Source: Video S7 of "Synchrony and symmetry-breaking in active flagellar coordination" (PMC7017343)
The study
The author films algae with 2 to 16 flagella, swimming freely or held on micropipettes, and follows individual flagella to ask how their movements are coordinated on one cell.

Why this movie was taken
Holding a cell still allows longer recordings than free swimming. It shows one Tetraselmis suecica cell, a species with four flagella aligned in two anti-parallel pairs, held on a micropipette. Fluid is injected by hand from a second pipette near the cell, in pulses of about 1 s, given at two times (t1 and t2). The exact pulse times are not stated. No genetic change or fluorescent marker is described; the image is greyscale, in a single panel. The printed clock runs from 0 to 8599 ms, about 22 ms per distinct frame on average, so single beats may not be fully resolved. The scale bar length is not given.

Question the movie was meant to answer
Does local mechanical stimulation by fluid change the activity of the flagella, and if so, which flagella, when, and for how long?

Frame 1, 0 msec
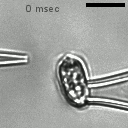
This Tetraselmis suecica cell is a walled green alga that normally swims with four flagella. They arise from an anterior pit as two anti-parallel pairs, and dynein-driven bending of their axonemes makes each one beat. In related green algae, membrane depolarisation and calcium entry alter beating within milliseconds, and mechanosensitive channels can trigger such changes. Here the holding pipette grips the rear flank of the cell, so the body cannot swim away and flagellar activity can be followed in place. The second pipette faces the anterior flank across a gap of about one cell width, so a pulse should load the flagella or nearby membrane. The experiment asks whether that load starts, stops or reshapes beating, and whether all four flagella respond together.

The cell looks intact, its body packed with refractile granules, probably starch and other chloroplast-associated material. The notched upper end is probably the flagellar pit. No flagellum can be seen extending from it, which suggests the cell is quiescent, perhaps with its flagella folded against the body. The pale rim along the flanks could include them, but could equally be an optical halo. One frame cannot exclude fast beating blurred or out of focus, and no fluid pulse is evident yet.

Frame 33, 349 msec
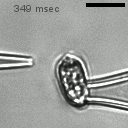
The cell's flagella stay quiet through this first third of a second: none sweeps out from the anterior pit, and the pale rim keeps nearly the same outline around the body. Flagella of related green algae beat at tens of cycles per second, so this interval could hold roughly ten beats or more. Repeated views with no flagellum extended make rest more likely than beating missed in a single frame, though motion out of focus remains possible. A resting cell has probably kept its dynein-driven bending switched off, as a control state and not through damage, since the body and its granules look unchanged.

Only the stimulus side changes. The injecting pipette holds almost still until about 305 ms, then begins a steady advance toward the anterior flank that has narrowed the gap by roughly 15%. This looks like positioning by hand before or during a pulse, but no flow is evident near the cell and the cell is not deflected, so t1 cannot be placed here. Any mechanosensitive response has yet to show.

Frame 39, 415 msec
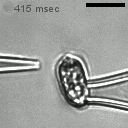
The cell's flagella remain at rest: none emerges from the anterior pit, and the rim and granules hold their places while the injecting pipette advances steadily, closing the gap by roughly a quarter in 66 ms. The approaching glass must push a little water toward the anterior flank, so this mild disturbance has evidently not been enough to start visible beating. In related green algae, mechanically triggered flagellar responses can follow a touch within about 10 ms (Pyramimonas octopus, PMC7616082). The silence therefore suggests that any load has stayed below the threshold of the mechanosensitive machinery, or that no real pulse has yet reached the cell.

The smooth, even movement favours manual positioning of the pipette. A faint out-of-focus disc has just appeared beside the clock. It is most likely a particle carried through the water, and on its own it cannot fix t1.

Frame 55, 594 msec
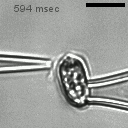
The cell's flagella on the side facing the injector have now left their resting position, the first clear response of the movie. From about 438 to 481 ms a faint strand peels away from that flank, still pointing rearward. By 547 ms there are two, probably one pair, and by 570 ms a sharply curved filament with a hooked end lies in the gap. This supports the idea that the flagella were folded back along the body.

They move toward the pipette, whereas an outward jet would press them onto the cell. Active dynein-driven bending, probably triggered by mechanosensitive calcium or voltage signalling, could do this, but so could water drawn in beside a jet or contact with the nearly touching tip, and no repeated beat cycle is resolved. The far-side rim barely changes, so any response looks local so far.

The water itself has probably sped up. The disc beside the clock moved about a third of a cell width per view at 415-438 ms, whereas another particle covers about a full cell width from the injector side between 481 and 504 ms. If both travel at comparable depths, the first pulse has begun by about 500 ms, just after the strand began to lift.

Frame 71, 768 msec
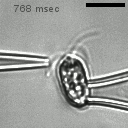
The cell has now switched on real beating, in the flagella opposite the injector. Neither is out at 636 ms, and by 660 ms two extend from the anterior pit, nearly parallel. They stand upright with a travelling-looking bend at 679 ms, arch toward the far side at 702 ms, stand up again in matching hooks at 726 ms, lie close to the far flank at 745 ms, and one is extended again at 768 ms. A jet could only push them away from the pipette, so these reversals in shape require dynein-driven bending. The two move roughly together at first but are clearly apart by 768 ms, so their phase is not locked; the sampling is too sparse to give a beat frequency.

The injector-side strands stay hooked in the gap, shifting little even as the pipette backs off slightly. My earlier reading of an active, local response there looks weaker: they may be passively displaced or pinned. Activation at a distance from the tip suggests a signal spreading through the cell, probably calcium or voltage, though flow could also reach the far pair directly. Two particles at 679 ms have each crossed too fast to be followed into the next view, consistent with the first pulse being under way.

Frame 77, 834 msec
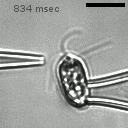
The cell keeps two of its flagella beating while the other two stay trailing along the injector-facing flank, so activation is still uneven among the four. The beating pair lies close together at 792 ms, then separates. By 834 ms one rises from the pit and curls into a deep hook, while the other extends nearly straight over the far flank. Different shapes at the same instant mean the two are out of phase, each bent by its own dynein activity. The straight one resembles a power stroke and the hooked one another part of the cycle, but at about 20 ms sampling whole beats could be missed.

The injector-side strands lose their hook and straighten rearward as the pipette withdraws, staying slightly clear of the body. This fits passive release of bent axonemes more than a beat, and strengthens the doubt about an active response there, although a slow active stroke is possible. Beating outlasts the closest approach, so it does not need the tip's near-contact; whether flow continues is not visible.

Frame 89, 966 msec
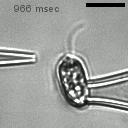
The cell keeps its far-side flagella beating while the injector-side pair settles back toward rest, so the four are now in clearly different states. The active two nearly overlap or one is hidden at 858 ms, then separate, one arched and one straight, at 877 ms. At 900 ms they reach out low over the far flank, as at the end of a power stroke. By 924 ms only one is clear, and it stands upright with a curved tip at 943 and 966 ms. Those two similar shapes could mean slower motion, or whole beats falling between samples. The second flagellum may overlap it or lie against the flank, so its stopping cannot be claimed.

The injector-side strands drift toward the body without any stroke as the pipette keeps withdrawing. This strengthens the view that they were passively displaced. Beating with the tip farther away suggests a sustained internal state, perhaps calcium- or voltage-dependent, though continuing flow could also maintain it.

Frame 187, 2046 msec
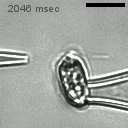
The cell holds its far-side flagella in an active state for another second, while the injector-facing pair returns to rest. The far-side flagella take a different bend at each view: upright and hooked at 1320 ms, one curled tightly over the pit beside another reaching out at 1494 ms, and arched low toward the far flank by 1867 and 2046 ms. Two distinct shapes, clear at 1254 and again at 1494 ms, show that the second flagellum, lost from view earlier, had not stopped for good. Short pauses between views remain possible.

The injector-side strands settle almost against the body without any visible stroke, so the cell seems to regulate its flagella separately, perhaps through differences between their basal bodies or in local calcium handling.

The pipette has been nearly stationary since about 1320 ms, so its movement is not driving the beating. The water has slowed too: a particle crossing in front of the cell from about 1250 to 1540 ms advances only about a quarter of a cell width per view, where particles around 500 to 700 ms crossed a cell width or more. Beating therefore seems to have outlasted the fast flow by most of a second, and at about 1.4 s it exceeds a nominal 1 s pulse. This favours a self-sustaining internal state over direct driving by the jet.

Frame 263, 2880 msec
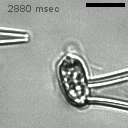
The cell keeps its far-side pair beating through another 0.8 s. At 2197 ms one flagellum curls into a hook over the pit while its partner lies extended over the far flank. The active flagella then alternate between low arches (2329, 2593 ms) and upright, hooked shapes (2461, 2725 ms), and by 2880 ms show a tight curl beside a straight tip. These shapes fit recurring recovery and power strokes, but the sparse views cannot give a rate or exclude short pauses.

The injector-facing pair stays folded along its flank without a stroke, so the cell still separates the two states. In a free cell, such one-sided beating would probably turn the body.

Activity has now lasted about 2.2 s, so a single 1 s pulse starting around its onset should be over. That strengthens the case for a persistent internal state, although leaking fluid or a spontaneous bout remains possible. From about 2461 ms the pipette moves forward past the cell's anterior end, with no evident change in beating.

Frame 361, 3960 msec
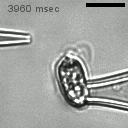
The cell keeps its far-side flagella beating for another second, and the active pair now revisits recognisable shapes. One flagellum curls over the pit while its partner reaches outward at 3055 ms, and a similar pairing returns at 3781 ms. An outstretched form appears at 3253 and 3606 ms, and a deep arch over the far shoulder at 3432 and 3960 ms. Such recurrence fits a repeated dynein-driven stroke cycle, with the two flagella out of phase at least when both are distinct. The intervals between matching shapes are not beat periods, because many cycles could fall between views.

The injector-facing pair remains folded, at most settling closer to its flank, so activity has not visibly spread to it. A small particle meets its shoulder at about 3451 ms and slides rearward along that flank until about 3540 ms, and still no stroke follows. Light contact there was evidently not enough to start this pair.

Beating has now lasted about 3.3 s with no clear decline, strengthening the case for a persistent internal state. A particle passing the injector around 3055 ms takes about 0.4 s to cross in front of the cell, so only slow drift remains, and no change in beating marks t2.

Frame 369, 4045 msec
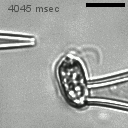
The cell keeps its far-side flagella beating as the injector starts to close in. The active flagella form a deep arch over the far shoulder at 3960 ms. By 4002 ms they show a raised bend over the pit and a second arch reaching farther outward, and at 4045 ms a low bend over the pit again leads into a hooked, outstretched end. Opposite bends in series could be one flagellum carrying a wave or two overlapping flagella, but either fits continuing dynein-driven bending. The return toward a similar shape within 85 ms is compatible with one or more beats, without giving a rate.

The injector-facing pair stays folded, so the cell still keeps its two sides in different states.

The pipette advances steadily toward the anterior end, as it did before the first response, perhaps in preparation for t2. Beating shows no clear response yet. A blurred particle passing near the cell's rear could reflect flow, but does not establish a new pulse.

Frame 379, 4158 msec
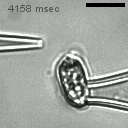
The cell keeps its far-side pair beating while the injector closes in, and two flagella are now easier to tell apart. The outer one is hooked at 4045 ms, extended at 4068 ms and almost straight by 4092 ms, while a separate low curve stays over the pit. Two flagella at different phases therefore explain the earlier paired bends better than one waveform. By 4134 ms an arch stands over the pit, and at 4158 ms it lies low on the far shoulder. The outer flagellum was already extended at 4026 ms, before the hook, so this order is not a single bend unrolling. The views, about 22 ms apart, more likely catch different beats: a Chlamydomonas cell can beat near 60 times a second (PMC3973360), and shapes from successive cycles would then look like slow motion.

The injector-facing pair stays folded, so the approach has not recruited it.

A blurred particle near the cell's rear travels away from the injector faster than the pipette advances, but only about a third of a cell width per view, much like the drift seen between pulses. With no change in beating, it does not mark t2.

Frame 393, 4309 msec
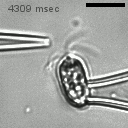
The cell now moves its long-folded injector-facing flagella, while the far-side pair keeps beating. That pair loosens slightly along its flank by 4290 ms, then lifts outward and kinks within the next 19 ms, with two strands seeming to cross. This is the best candidate yet for a response around t2. As in the first episode, the flagella move toward the injector side, against an outward jet, so dynein-driven unfolding is plausible, probably after calcium or voltage signalling. The tip lies clear of the strands, which makes contact less likely than before, but suction or recirculating flow could still lift them, and no repeated stroke is resolved.

The far-side flagella pass from outstretched to low over the shoulder by 4266 ms and rise again by 4290 ms. At 4309 ms they fan apart from the pit, one raised and one reaching outward, still out of phase. New specks appear in the same frame, and another had moved forward along the injector-facing flank by 4177 ms. Both suggest flow, without proving injection.

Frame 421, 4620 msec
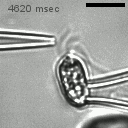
The cell has now recruited its injector-facing flagella and, for about a tenth of a second, throws all its visible flagella forward. From 4333 to 4441 ms no flagellum reaches over the far flank: the far-side pair leaves its usual strokes, and both sides gather in front of the pit, first as a bundle leaning toward the injector, then as a fan at 4398 ms and about four nearly upright strands at 4422 ms. Together they swing to the far side by 4464 ms, and by 4530 ms they part again, some pointing back toward the injector while another trails along the far flank. Suction or a steady jet alone cannot readily explain these opposed, changing shapes, so dynein-driven beating is now the better reading of the unfolding at 4309 ms.

This resembles the mechanically triggered shock of the related alga Pyramimonas octopus, in which flagella are briefly thrown in front of the cell for under 100 ms before ordinary strokes resume (PMC7616082). A similar escape response is therefore plausible here, probably set off by calcium or voltage signalling and consistent with t2. The pulse is not directly visible, however, and strands appear to reach the tip at 4375 and 4441 ms, so contact or flow may have added to it. A large body entering near the cell's rear comes after recruitment began, making it an unlikely trigger.

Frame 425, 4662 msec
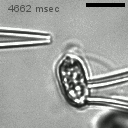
The cell keeps flagella on both sides beating as the injector starts to withdraw, so the newly recruited injector-side set has not dropped straight back to its folded rest. At 4639 ms the strands on that side leave the pit toward the injector and bend sharply back, tips pointing forward and away. By 4662 ms they form a low, tight arch over the pit. A bend that reverses within one filament, then changes again in 23 ms, strengthens the case for dynein-driven beating over passive lifting by flow.

The far-side flagella rise into a broad double arch at 4639 ms and are lower and outstretched at 4662 ms, as in a power stroke. At 4639 ms the strands sort into two groups, with similar curves within each, as expected if partners in a pair move nearly together while the pairs differ in phase. That is tentative, since overlap hides individual flagella and whole beats may be missed.

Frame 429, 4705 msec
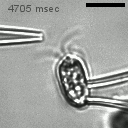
The cell now drives flagella on both sides through large, differing bends, the clearest view yet that most, probably all four, are active. On the injector side, the arch over the pit at 4662 ms gives way to a short bundle reaching toward the injector at 4686 ms, then to strands splayed outward at 4705 ms. The far-side flagella are outstretched, then reduced to a faint strand near the flank, then seen as one raised, curved form and one low arch. Each side thus shows both extended forms, as in a power stroke, and curled forms, as in recovery. Views this far apart may come from different beats, so their order does not trace one stroke or show which side leads.

The differing shapes within single views show that the flagella are not all in step. Other quadriflagellate algae hold fixed gaits, but three views cannot establish one here. The withdrawing pipette could drag nearby strands after it, yet it cannot also raise the far-side flagella into these curves, so dynein-driven beating remains the better explanation. Activity persists as the tip retreats.

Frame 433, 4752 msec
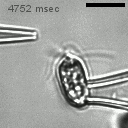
The cell keeps its injector-side strands and its far-side pair in different shapes, with roughly four strands now separable. The injector-side strands, splayed outward at 4705 ms, point obliquely rearward by 4728 ms, one of them nearly straight. By 4752 ms strands bend back beside the flank, with a blurred bundle near the pit. The retreating pipette would tend to draw them outward, so their move toward the body favours dynein-driven bending, though views this far apart cannot show whether it is one stroke. Return to the folded rest posture is an alternative that later views must exclude.

The far-side flagella change from raised curves to two linked arches at 4728 ms, then to one low arch and one nearly straight, outstretched flagellum at 4752 ms. At 4728 ms two strands can be made out on each side, strengthening the case that all four are engaged. Partners on the same side differ in shape, so my tentative idea of tight synchrony within each pair looks weaker.

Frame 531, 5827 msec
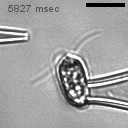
The cell keeps flagella on both sides active for another second, so the injector-side set has not refolded, the alternative I left open in the last note. Those flagella trail obliquely rearward at 4926 and 5101 ms, reach out to the side at 5652 ms, and slant rearward again at 5827 ms beside a tight arch over the pit. The far-side flagella meanwhile pass from low arches to a straight reach at 5280 ms, an upright hook at 5652 ms and a raised curve at 5827 ms. Such reversals require dynein-driven bending, though the sampling gives no rate.

Recruitment has lasted about 1.5 s, with the injector nearly still since about 5.0 s. A particle still crosses most of a cell width per view at 4927-4969 ms, but another advances only about a third of one at 5082-5167 ms, so faster flow seems to have ended by about 5.1 s while beating went on. After the first episode this pair settled within about half a second, so the second response is more durable, probably through a stronger or cumulative calcium or voltage signal.

Often only one long flagellum per side catches the eye. At 5629 and 5761 ms, however, each side shows one curled and one extended flagellum, so all four are engaged.

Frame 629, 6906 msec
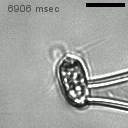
The cell keeps flagella on both sides beating after the injector has gone, so their activity does not depend on the pipette staying nearby. The tip retreats by 6204 ms and is out of view by 6378 ms, yet over the next half second the injector-side flagella go from slanting rearward to reaching sideways at 6732 ms, then curl tightly beside the pit at 6906 ms. The far-side flagella also change from a raised curve to a straight, outstretched form.

At this scale, water motion driven by the pipette stops almost at once when its driving force ends, so a lingering jet is an unlikely cause, though a leak from beyond the view is possible. The injector-side set has now been active for about 2.6 s, well beyond a nominal 1 s pulse. That favours a persistent internal state, probably maintained by calcium or voltage signalling.

Two curls with two extended strands at 6006 ms show again that all four flagella are engaged. No decline is evident, but brief pauses could be missed.

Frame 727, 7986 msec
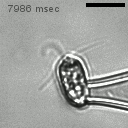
The cell keeps all four flagella engaged for another second with the injector out of view. Two strands can be separated on each side at 7081, 7260 and 7609 ms.

Flagella on the same side are often at different stages. At 7260 ms each side has one arched flagellum beside one extended, and at 7986 ms an injector-side hook stands above a straight, rearward-slanting partner. This weakens further the idea that same-side partners move together. It could mean that one flagellum from each side beats in step, with two such groups alternating, as in the trot-like gaits known from other quadriflagellate algae. The 7609 ms view, with both injector-side strands similarly curved, shows the pattern is not established.

Injector-side activity has now been followed for about 3.7 s and far-side activity for over 7 s, with no visible return to rest. Basal-body coupling probably helps coordinate the flagella while persistent calcium or voltage signalling keeps dynein active. A particle passing the cell between about 7740 and 7830 ms drifts about a third of a cell width per view with no injector in sight. Slow drift of this kind, from background flow or the flagella's own pumping, is therefore not a sign of injection.

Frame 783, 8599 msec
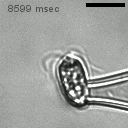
The cell keeps flagella on both sides beating to the end of the recording, with no visible return to the folded rest posture. A far-side flagellum reaches out straight at 7986 and 8184 ms and hooks over the shoulder at 8094 and 8292 ms. The injector-side strands also look much alike at 8094 and 8292 ms, so the combined pattern recurs. This suggests steady dynein-driven beating with a repeatable phase relation, probably aided by basal-body coupling; sparse sampling gives neither rate nor gait.

That relation then shifts. At 8448, 8467, 8580 and 8599 ms the two injector-side flagella run nearly side by side in similar curves, while the far side mostly still shows one curled and one extended flagellum. The injector-side partners have probably slipped closer in phase, so coupling between flagella looks flexible, not fixed. All four are not separable in every view.

Overall, this cell activated its far pair at about 0.65 s and recruited its injector-facing pair at about 4.3 s; activity then lasted about 8 and 4.3 s. That fits mechanically triggered, stepwise activation with long internal persistence, perhaps calcium- or voltage-based. With the pulses inferred only from passing particles and no unstimulated control, a spontaneous bout remains possible.

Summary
*Tetraselmis* bends its four flagella with axonemal dynein, and this cell could engage them in stages. It started quiescent, with no flagellum extended from the anterior pit and the flagella probably folded along the body. From about 440 ms, as the injector approached, the injector-facing strands lifted and hooked. They then settled back without a resolved stroke, so this was probably passive displacement. Between 636 and 660 ms the far-side pair unfolded and began changing shape as beating flagella do. It was active in views up to 8599 ms, while the injector-facing pair stayed folded for seconds. The injector returned near 4 s. At about 4290-4309 ms the folded pair lifted, and from 4333 to 4441 ms flagella of both sides were gathered forward. By 4530 ms they were moving through opposed shapes, and all four were later separable (5629, 5761 ms). Activity continued after the pipette left view (by 6378 ms) and to the end. Mechanically triggered calcium or voltage signalling is a plausible switch, but neither was measured.

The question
Partly answered. Flagellar activity changed twice, each time near an injector approach. The far-side pair started at about 0.65 s (636-702 ms; 834 ms shows two distinct shapes) and stayed active for about 8 s. The injector-facing pair joined at about 4.3 s (4290-4530 ms; 4705 ms shows both sides extended) and stayed active for about 4.3 s. Both durations are minimum values, because the recording ends before any return to rest. The pulses are not directly visible, but passing particles hint at them: some crossed a cell width or so per view around 0.5-0.7 s and again until about 4.97 s, against a fifth to a third of one from about 1.25 s, from about 5.1 s, and even after the pipette had gone. Beating outlasted both fast spells, so it does not need the jet, though short pauses could be missed. Particle depth is unknown, so latency is not fixed, and one cell without an unstimulated control leaves spontaneous activation possible.

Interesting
First, the pair farther from the injector activated first, and the injector-facing pair stayed folded for over 3 s beside beating neighbours, even when a particle brushed its shoulder (3451-3541 ms). Flagella may differ in threshold, perhaps with basal-body age, or flow may have loaded them differently. The order is clear, the cause uncertain. Stimulating each side in turn, with tracer beads, basal-body age markers and calcium imaging, would separate these.

Second, at recruitment the far-side pair left its ordinary strokes, and all visible flagella were thrown forward for about 0.1 s (4333-4441 ms). This resembles the touch-triggered shock of *Pyramimonas octopus* (PMC7616082), so a brief escape response may precede sustained beating. Confidence is moderate, because strands appear to reach the pipette tip. Graded pulses from a more distant tip, with calcium removal or channel blockers, could test it.

Third, flagella on the same side often differed in shape once active (7260, 7986 ms), and similar combined patterns recurred (8094, 8292 ms), as if partners lay on opposite sides. The injector-side two then ran nearly side by side (8448, 8580, 8599 ms), so the phase relation probably slips. Confidence is low: views about 22 ms apart can come from different beats, and their order cannot be read as a stroke. Filming near 1000 frames per second and tracking each flagellum's phase would show it.

